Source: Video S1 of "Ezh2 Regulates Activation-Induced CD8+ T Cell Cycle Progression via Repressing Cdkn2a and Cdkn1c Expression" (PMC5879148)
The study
The authors ask what the histone methyltransferase Ezh2 does in naive mouse CD8+ T cells after activation, comparing wild-type cells with cells in which Ezh2 is deleted either during thymocyte development or only after activation.

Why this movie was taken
It is the wild-type example in a set of three live-imaging movies, one per genotype. Naive CD8+ T cells were isolated, labelled with the cell-tracking dye CellTrace Far Red, and stimulated in a silicone micro-insert on a dish coated with anti-CD3, with soluble anti-CD28. Single panel: DIC (grey) overlaid with the Far Red dye (red). Zeiss LSM880, 40x oil objective, 37°C, 5% CO2, tile scans every 10 min; played at 2 frames per second. The printed clock (hh:mm) is time after stimulation and runs from 24:34 to 39:14. A white arrowhead marks one cell tracked by the authors; arrowheads of other colours are the authors' marks for events in the tracked cell. Scale bar 30 µm.

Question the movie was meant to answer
How do individual stimulated wild-type T cells behave over time, and do they divide, and if so when?

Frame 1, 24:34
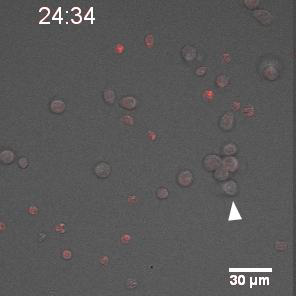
These naive mouse CD8+ T cells are a day into activation: plate-bound anti-CD3 is engaging their T cell receptors while soluble anti-CD28 supplies costimulation. From other work, these signals drive Myc, mTOR and IL-2 receptor programmes, so a small resting lymphocyte grows into a blast, makes its first division roughly 24 to 40 hours after stimulation, and then cycles much faster. Ezh2, which deposits the repressive H3K27me3 mark, is intact here, so this movie sets the normal timing and fate against which the deleted cells will be judged.

The population has already split. Many cells are rounded blasts about 10 to 12 µm across, well above the 6 to 7 µm of a resting T cell, so they have committed to growth. Others remain small, and several of these are compact or ragged with concentrated CellTrace; they are probably unactivated, dying or dead. The blasts look dimmer, perhaps because the dye is spread through a larger volume, though an earlier division cannot be excluded from one frame.

The tracked cell is a blast of about 10 µm with little dye signal, at the edge of a five-cell cluster. Activated T cells often cluster through LFA-1 and ICAM-1, although recent sisters could also sit together. No cell shows a cleavage furrow, so division remains to be seen.

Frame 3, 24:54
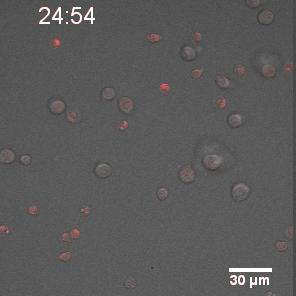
The blasts are rearranging their contacts but have not divided. Over 20 minutes the five-cell cluster comes apart in the plane of the dish: one blast keeps its place while a blurred mass appears over and beside it, so some neighbours have probably climbed off the anti-CD3 surface onto it. The tracked cell leaves the cluster instead, settling about 8 µm away as a single round cell. It now looks closer to 12 to 13 µm wide, too quick a gain for growth alone, so it has probably spread or changed height on the antibody. Two nearby elongated blasts round up without a furrow.

Adhesion also separates the two populations. Most isolated blasts barely move, consistent with T cell receptor and integrin anchorage, whereas many small, dye-rich cells appear to shift tens of micrometres, mostly in the same direction. That shared heading suggests passive drift of poorly attached cells rather than crawling, and fits their being unactivated or dying, although a few stay put.

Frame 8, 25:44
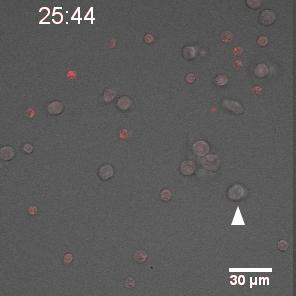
The blasts keep growing and rearranging rather than dividing; no cell shows a furrow over these 50 minutes. The tracked cell stays anchored within about 2 µm of where it was, round and still about 12 to 13 µm wide, consistent with a cell in late interphase, although DIC cannot stage it.

In the nearby cluster, the out-of-focus mass gives way within 20 minutes to a sharp, round blast beside the one that kept its place. Because the mass was already there, this is probably a cell settling back onto the anti-CD3 surface, not a birth.

Another blast becomes polarised in the last 20 minutes, stretching to about 16 µm and shifting several micrometres. Actomyosin-driven crawling is likely, since T cells generally round up for mitosis.

Several loosely attached, dye-rich cells travel 65 to 80 µm on near-parallel paths at similar average speeds, strengthening the case for passive drift.

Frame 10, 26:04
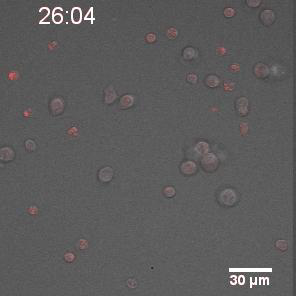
The blasts are shifting from anchorage towards crawling, and none has clearly divided. The tracked cell, followed by position because its arrowhead is gone, takes on a teardrop shape within 10 minutes, with its pointed end on the side it is leaving, then rounds up again about 7 µm from its start. The tapered end suggests a uropod, a rear pulled in by actomyosin. This weakens my earlier view that the cell was firmly anchored, and rounding at an unchanged 12 to 13 µm does not by itself mean mitosis. Several other blasts also become pointed or elongated while barely moving, so they are probably probing the antibody surface.

The blast that was crawling first rounds up, then elongates again with a slight waist. This could be a contractile crawling shape or early cleavage; only two separate daughters would settle it.

Out-of-focus material keeps shifting around the three-cell cluster, which favours cells moving over their neighbours rather than division.

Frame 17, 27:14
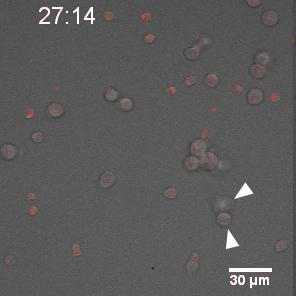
The tracked cell divides, the first clear division here. At 26:24 it is still one round blast, nearly 13 µm across, with even granular texture that would fit mitosis, though DIC cannot show chromosomes, and the authors point to it with the coloured arrowhead they use for a first division. Ten minutes later two touching daughters of 9 to 10 µm stand in its place, close to the size expected from halving its volume. Cleavage therefore fell between samples. Dye dilution cannot confirm it independently: the mother already carried only about a fifth or less of the CellTrace in the blasts of the nearby cluster. It may have taken up or kept little dye, and an uncounted division before filming cannot be excluded.

The daughters stay together but behave differently. One remains in focus on the dish while its sister blurs and shifts around it, probably partly lifted off the anti-CD3 and still attached. This could reflect sister adhesion or a lingering midbody bridge, and does not show different fates.

The waisted blast alternates between stretched and round but remains one 12 µm cell, so its waist was crawling, not cleavage.

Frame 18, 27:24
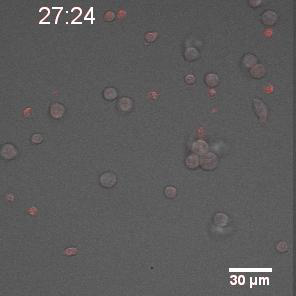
The tracked cell's daughters stay paired but change places, and no other blast divides in these 10 minutes. The focused daughter, still about 9 to 10 µm wide, shifts only 2 to 3 µm, while the out-of-focus sister passes from one side of it to the other. The simplest reading is that one daughter grips the anti-CD3 while the other, lifted off, pivots around it through adhesion or a residual midbody bridge. The two could also have swapped places on the dish, because the dye does not distinguish them. The lifted material beside the three-cell cluster swings the opposite way, which argues against one shared current moving both.

Elsewhere, a round blast stretches to about 18 µm and its centre shifts about 11 µm, roughly 1 µm per minute. Without a furrow, this is probably actomyosin-driven crawling. In a nearby pair, the blurred blast comes into focus beside its partner, probably resettling on the antibody rather than being newly born.

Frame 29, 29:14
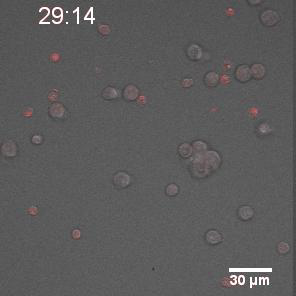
The tracked cell's daughters have parted and begun growing again. By 27:44 the blurred sister has settled on the dish beside its partner, and at 27:54 the authors' arrowheads mark both cells with a clear gap between them, their centres about 15 µm apart. At 29:14, without arrowheads, the same two dim cells are about 28 µm apart, so any midbody bridge or sister adhesion has been released within about 80 minutes of cleavage. Both are roughly 1 µm wider than soon after division. Growth for another cycle is likely, although spreading on anti-CD3 could add width. Both look alive and similar, with no sign of different fates.

The cluster now has at least four blasts in focus, and the blurred material has largely gone. Resettling explains this most simply, but a division hidden in the cluster cannot be excluded.

The 18 µm crawler alternates between round and teardrop shapes without dividing, so its polarity is short-lived. Another blast shifts about 9 µm, which suggests slower crawling.

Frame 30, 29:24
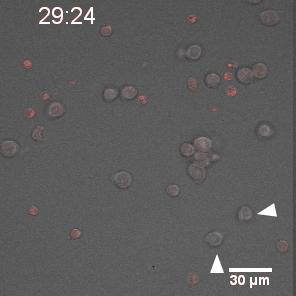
The tracked cell's division has yielded two separate, apparently viable daughters, still in interphase-like form nearly three hours after cleavage. The authors' two arrowheads return to the same two blasts, which supports the lineage assignment between their marks. They remain about 28 µm apart and move no more than 1 to 2 µm, so both are probably held on the anti-CD3 for now. Their outlines change slightly: one is about 10 µm wide, the other about 12 µm and faintly tapered. That is probably cortical actin remodelling, because ten minutes is too short to judge growth, and it is no evidence of different fates.

The blasts in the cluster rearrange much more, loosening from a compact clump into a chain with a small blurred lobe at its side. Crawling over neighbours explains this best; the lobe could be a uropod, a bleb or a small attached cell. Overlap could hide a division, but no separating daughters are resolved.

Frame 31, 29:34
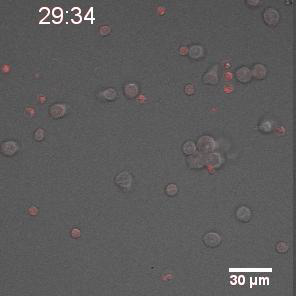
The cluster's blasts pull back together without dividing. The loose chain folds into a compact two-by-two group of four in-focus blasts, with individual cells shifting roughly 7 to 8 µm if I match them correctly. No extra in-focus blast appears, so crawling over neighbours, probably with LFA-1/ICAM-1 adhesion, remains the best explanation. A small, CellTrace-rich body now sits against the group. It is probably a dying cell or debris that drifted in and stuck, since other dye-rich cells still shift about 15 to 25 µm in a shared direction, but it could have been hidden under or above the group.

The tracked cell's daughters stay about 28 µm apart, each moving under 2 µm. Both now have smooth outlines, about 10 to 11 and 12 µm wide, so the earlier taper was transient cortical remodelling.

Several other blasts polarise: one draws into a triangle and another extends a tapered end, probably a uropod, while their bodies barely move.

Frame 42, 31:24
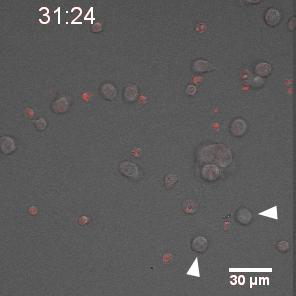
The tracked cell's daughters both persist as smooth, apparently healthy blasts about five hours after cleavage, but neither divides again. In other single-cell imaging, activated CD8+ T cells took about 13 hours per early cycle, with a spread of about 5 hours (PMC4346633), so both are probably still progressing through interphase. Each is about 11 to 12 µm wide, showing no clear further growth, although width in DIC is a poor guide to volume. One holds within 2 µm while its sister creeps about 9 µm away, mostly after 30:14, widening their separation to about 37 µm. That probably reflects different adhesion and motility, not fate.

The cluster keeps reshuffling, and ends as two large, overlapping blasts beside a focused one, without resolved daughters. A round blast newly seen beside it may be the elongated cell that crawled in after 31:04, or may have left the cluster.

A small, dye-bearing cell becomes angular, then elongated. It could be polarising or blebbing, so my view that such cells are mainly unactivated or dying remains provisional.

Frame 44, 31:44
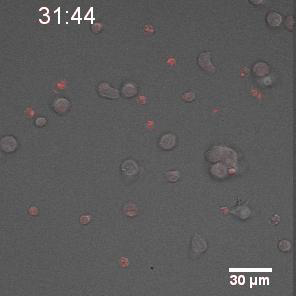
The tracked cell's daughters both break their round shape without dividing, so they are remodelling their cortex rather than entering mitosis. Round until 31:34, one then narrows to a point that reaches a small CellTrace-rich body beside it, and its sister stretches to about 15 µm, also tapered. Both centres shift less than about 3 µm, which suggests probing or a brief attempt to polarise. The first point could instead be a uropod or an adhesion tether. That dye-rich body stays within about 10 µm while other dye-rich cells drift 35 to 45 µm in one direction, so the daughter is probably holding it.

A blast beside the cluster, if I follow it correctly, travels about 50 µm the same way. It probably lost its grip on the anti-CD3 and drifted, though crawling may have contributed; passive drift is therefore not confined to dye-rich cells.

Two other blasts bend into bean shapes but yield no daughters. The cluster's blasts also reshuffle, with a small dye-rich body now against them.

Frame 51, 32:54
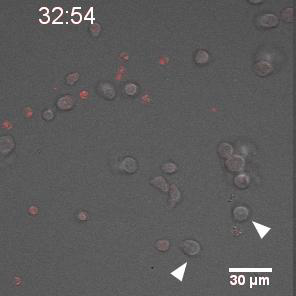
A second blast has probably divided, while the tracked cell's daughters remain in interphase-like form. By 32:14 a round blast about 12 µm wide has appeared between one daughter and the cluster, and at 32:24 it is still one smooth sphere. Ten minutes later it is gone, and a dumbbell of two equal lobes, each about 9 to 10 µm, lies roughly 25 µm away, the shape and size expected if that blast were cleaving. By 32:54 the lobes are two tapered, matching cells, still nearly touching. The similar, moderate CellTrace of blast and pair fits a mother and sisters, but two drifting blasts that met remain possible. The pair keeps moving in the shared drift direction, so it was probably weakly attached, as a rounded mitotic cell would be.

Both tracked daughters are round again within 20 minutes, so their tapering was brief; about 42 µm now separates them. The dye-rich body apparently slipped away within 10 minutes, so any tether was short-lived.

A small, dye-bearing cell near the new pair repeatedly changes shape without drifting, suggesting it is alive and adherent.

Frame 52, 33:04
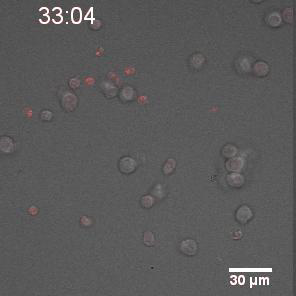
The newly formed pair stays together as its cells change shape, supporting sisterhood more than a chance meeting, though it is still not proof. Within 10 minutes the two tapered cells give way to a round, focused cell about 9 µm wide and a blurred neighbour still touching it. One has probably lifted off the anti-CD3 while held by adhesion or a midbody bridge, as in the tracked cell's first daughters. The pair has shifted about 11 µm, so drift or crawling continues.

The tracked daughters do not divide. Each moves only about 2 µm and stays near 12 µm wide; one smooths its outline while its sister gains a slight point, which fits passing cortical remodelling.

A small, dye-bearing cell leaves one daughter's side, moving about 11 µm and becoming squarish with a faint dye-bearing tail. That suggests crawling with a uropod, but drift could contribute. In another pair, a blurred blast swings about 15 µm around its focused partner, so such pivoting is not itself evidence of recent division.

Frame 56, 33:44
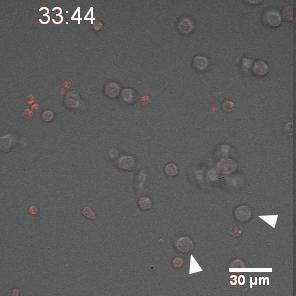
The tracked cell's daughters remain undivided, but one makes a large, reversible change of shape. Round until 33:14, it stretches to about 25 µm by 33:24, with a narrow shaft reaching the cluster, then shortens to a teardrop with its tail on the far side, and is round again at 33:44, barely 1 µm from where it began. Actomyosin-driven polarisation, or a brief adhesion to the cluster pulling it out, could explain this; no daughters result. Its sister shifts only 3 to 4 µm. The authors' arrowheads again mark both, now 12 to 13 µm wide and about 46 µm apart. Their roundness alone does not show mitosis.

The probable newer sisters stay associated while one circles the other, still favouring sisterhood. The focused cell has a net shift of only 2 to 3 µm, so it has probably regained its grip on the anti-CD3.

The cluster's blasts lift or climb into several blurred bodies around one focused blast, which could hide a division. Three dye-rich bodies collect together, probably poorly attached cells sticking to one that had stayed put.

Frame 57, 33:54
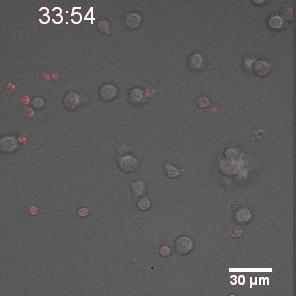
The tracked cell's daughters remain undivided and anchored. Both are still round, 12 to 13 µm wide and about 46 µm apart, and each shifts less than 2 µm, so the stretching seen earlier does not resume. A prolonged interphase fits, but staying round does not show approaching mitosis.

The cluster gathers itself again. The blurred blasts on one side disappear, and a compact clump forms around the focused blast, with a second cell now sharp against it. They probably climbed back or resettled, although overlap could hide a division. The pair I take to be the newer sisters also closes up, its lifted partner rounding and coming nearer focus.

Contacts loosen elsewhere: two touching blasts separate to about 20 µm, and the three dye-rich bodies disperse, so their sticking was brief. A moderately labelled cell extends a pointed process without travelling, probably polarising or forming a uropod. One blast apparently shifts about 37 µm, if matched correctly; drift is more likely than crawling.

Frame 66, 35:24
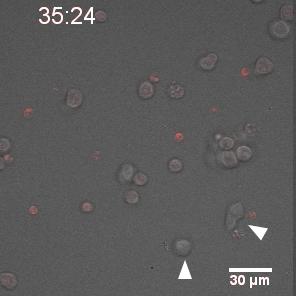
One of the tracked cell's daughters has become strongly polarised, or may be starting cleavage, nearly nine hours after the first division. It is mostly round until 34:24, draws into a teardrop by 34:54 and rounds again by 35:14. Ten minutes later it is a flat, waisted body about 20 µm long. The unequal lobes and the earlier reversible tail favour actomyosin-driven crawling, but a second division is plausible at this age, and only separate daughters would settle it. Its sister also polarises briefly, stretching into a teardrop at 35:04, but it stays in place and is round again, about 12 µm wide, ten minutes later. Both sisters are therefore motile, but only one moves far. The returning arrowheads confirm which cells are followed.

The probable newer sisters part by 34:24 and remain similarly dim, round and about 10 µm wide, which fits release of an adhesion or midbody bridge.

Another cell drifts about 30 µm and becomes beaded and granular by 34:54, probably through apoptotic blebbing, if I match it correctly. The cluster's blasts keep shifting in and out of focus without a resolved division.

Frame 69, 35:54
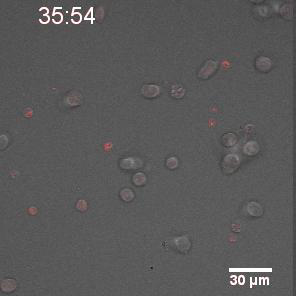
The polarised daughter of the tracked cell was crawling, not dividing. Its waisted, roughly 20 µm body swings about a quarter turn by 35:34 without cleaving, then rounds into one 12 to 13 µm cell by 35:44. Its centre shifts about 14 µm over 20 minutes, consistent with actomyosin-driven motility, then it nearly stops, so it has probably regained its grip on the anti-CD3. Its sister stays within about 2 µm but becomes irregular and extends a blunt process on one side, probably cortical remodelling. Some nine and a half hours after the first division, both remain undivided, now about 55 µm apart.

In the small group between them and the open dish, a blast reaches a two-lobed form about 16 µm long by 35:54, with one lobe sharp and the other blurred. It could be cleaving, but a crawling shape or two overlapping cells would look the same.

The beaded cell persists without recovering, favouring apoptosis, while a dye-rich cell drifts about 50 µm past the anchored blasts. The cluster loosens around out-of-focus material, with no division resolved.

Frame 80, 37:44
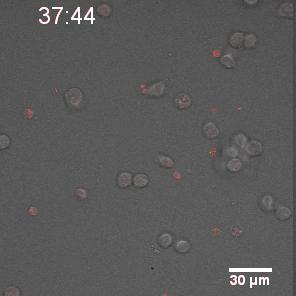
Both daughters of the tracked cell divide, completing a second generation almost in step. One, irregular or blurred earlier, is a smooth sphere about 12 µm wide at 36:34, and two touching cells of about 9 µm replace it by 36:44. Its sister loses a tapered shape, rounds to about 13 µm at 36:54, and is two cells by 37:04. Rounding just before cleavage fits mitotic cortical tension, and the authors' arrowheads mark both rounded cells.

The second cycle therefore took about 10 to 10.7 hours. Sisters born together divide 10 to 30 minutes apart despite their different motility, which suggests shared inheritance of cell-cycle machinery; in other imaging, CD8+ T cell siblings also divided synchronously while unrelated cells in the same wells did not (PMC4346633). All four granddaughters look viable, each pair about 13 µm apart.

A larger blast briefly beside the first pair is probably a visitor, since it comes in from the edge of the view. Another irregular blast, near the top pair of crawlers, rounds to a sphere of about 12 to 13 µm by 37:24. At 37:44 it is gone and two equal, adjoining cells lie about 20 µm away, so it probably divided. The earlier two-lobed blast became one pointed cell, so it was not cleaving. The beaded cell remains unrecovered.

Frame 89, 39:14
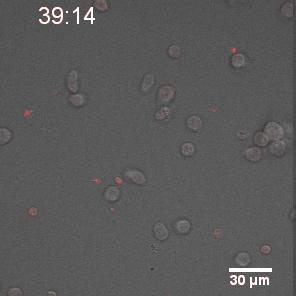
The wild-type blasts keep proliferating: another untracked cell clearly divides while the tracked cell's four granddaughters begin a new interphase. The dividing blast is a stationary sphere of about 13 to 14 µm at 38:14, and at 38:24 two touching cells replace it. It had stayed a single cell in view since 24:34, so this first visible division comes about 12 hours after the tracked cell's. Its CellTrace had already fallen to about a third before cleavage, probably in part because growth diluted it, since a small immobile cell kept its dye constant; dimness alone therefore does not prove division. One daughter then stretches to about 16 µm, so motility probably resumes within an hour of cleavage.

Following the granddaughters by position, without arrowheads, one sister pair stays about 15 µm apart, while the other separates to about 46 µm as one cell crawls, elongating and then rounding. This fits variable adhesion, not fate. Three remain healthy-looking, about 10 to 13 µm across; the fourth is partly outside the view. The lineage thus shows two division rounds and no visible death.

The probable new pair near the top drifts out together at a steady 2 to 3 µm per minute, suggesting weak attachment. Overlap in the cluster could still hide divisions, and beaded cells show no recovery.

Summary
Naive wild-type CD8+ T cells, stimulated through the T cell receptor and CD28, grow into blasts that divide and return to growth. At 24:34 blasts 10 to 12 µm wide already sit among small, CellTrace-rich cells, many of which later drift together, probably because they are unactivated, dying or poorly attached. The tracked blast leaves its cluster, reaches 12 to 13 µm and divides between 26:24 and 26:34 into daughters of 9 to 10 µm. The sisters stay paired, part by 27:54, and widen to 12 to 13 µm by 33:44. Both polarise briefly and reversibly, probably through actomyosin. They round up and divide between 36:34 and 36:44 and between 36:54 and 37:04. The lineage thus produces four granddaughters, with no visible death by 39:14, when one is only partly in view. Elsewhere one blast, single since filming began, clearly divides between 38:14 and 38:24, and two others probably do between 32:24 and 32:34 and between 37:34 and 37:44. Clustered blasts keep reshuffling, probably by adhesion and crawling, and a few cells become beaded, probably by apoptosis.

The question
Yes, stimulated wild-type cells divide, and the movie shows this clearly for the tracked lineage. Its mother divides about 26.5 hours after stimulation (26:24 to 26:34), which the authors' arrowhead marks as the first division, and both daughters divide near 37 hours (36:34 to 37:04), giving a second cycle of about 10 to 10.7 hours. Between divisions the cells grow, probe, crawl and regain their grip.

For the population the answer is partial. Timing is uneven: another blast first divides in view about 12 hours after the tracked cell. Only that one untracked division is clear, two more are probable, overlap in clusters could hide others, and many small cells never visibly divide. The tracked mother was already dim, so an earlier, unfilmed division cannot be excluded; yet the late blast lost about two-thirds of its CellTrace signal before dividing, so dimness alone does not show one. One genotype cannot show what Ezh2 does.

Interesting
1. Both sisters divide within 30 minutes of each other after about 10 hours, despite different motility, while another blast makes its first visible division about 12 hours after their mother's. Timing may therefore be shared within a family and vary between families. Other imaging supports this: CD8+ T cell siblings divided synchronously, but unrelated cells in the same wells did not (PMC4346633). One pair here could match by chance. Many lineages with a FUCCI reporter, with and without Ezh2, would show whether it affects this inheritance.

2. Daughters of 9 to 10 µm regrow to about the mother's 12 to 13 µm before dividing, so the cells may regulate size at division. My confidence is moderate to low, because spreading alters DIC width. Volume imaging or suspended-mass measurements, with mTOR partly inhibited, would test it.

3. After the tracked cell's division, one daughter shifts around its focused sister and they separate only by 27:54; a probable second pair does likewise for longer. A midbody bridge or integrin adhesion could hold them. The pairing is well supported, the cause is not, and unrelated blasts also pivot. Labelled tubulin or CEP55, with LFA-1 blockade, would distinguish these.

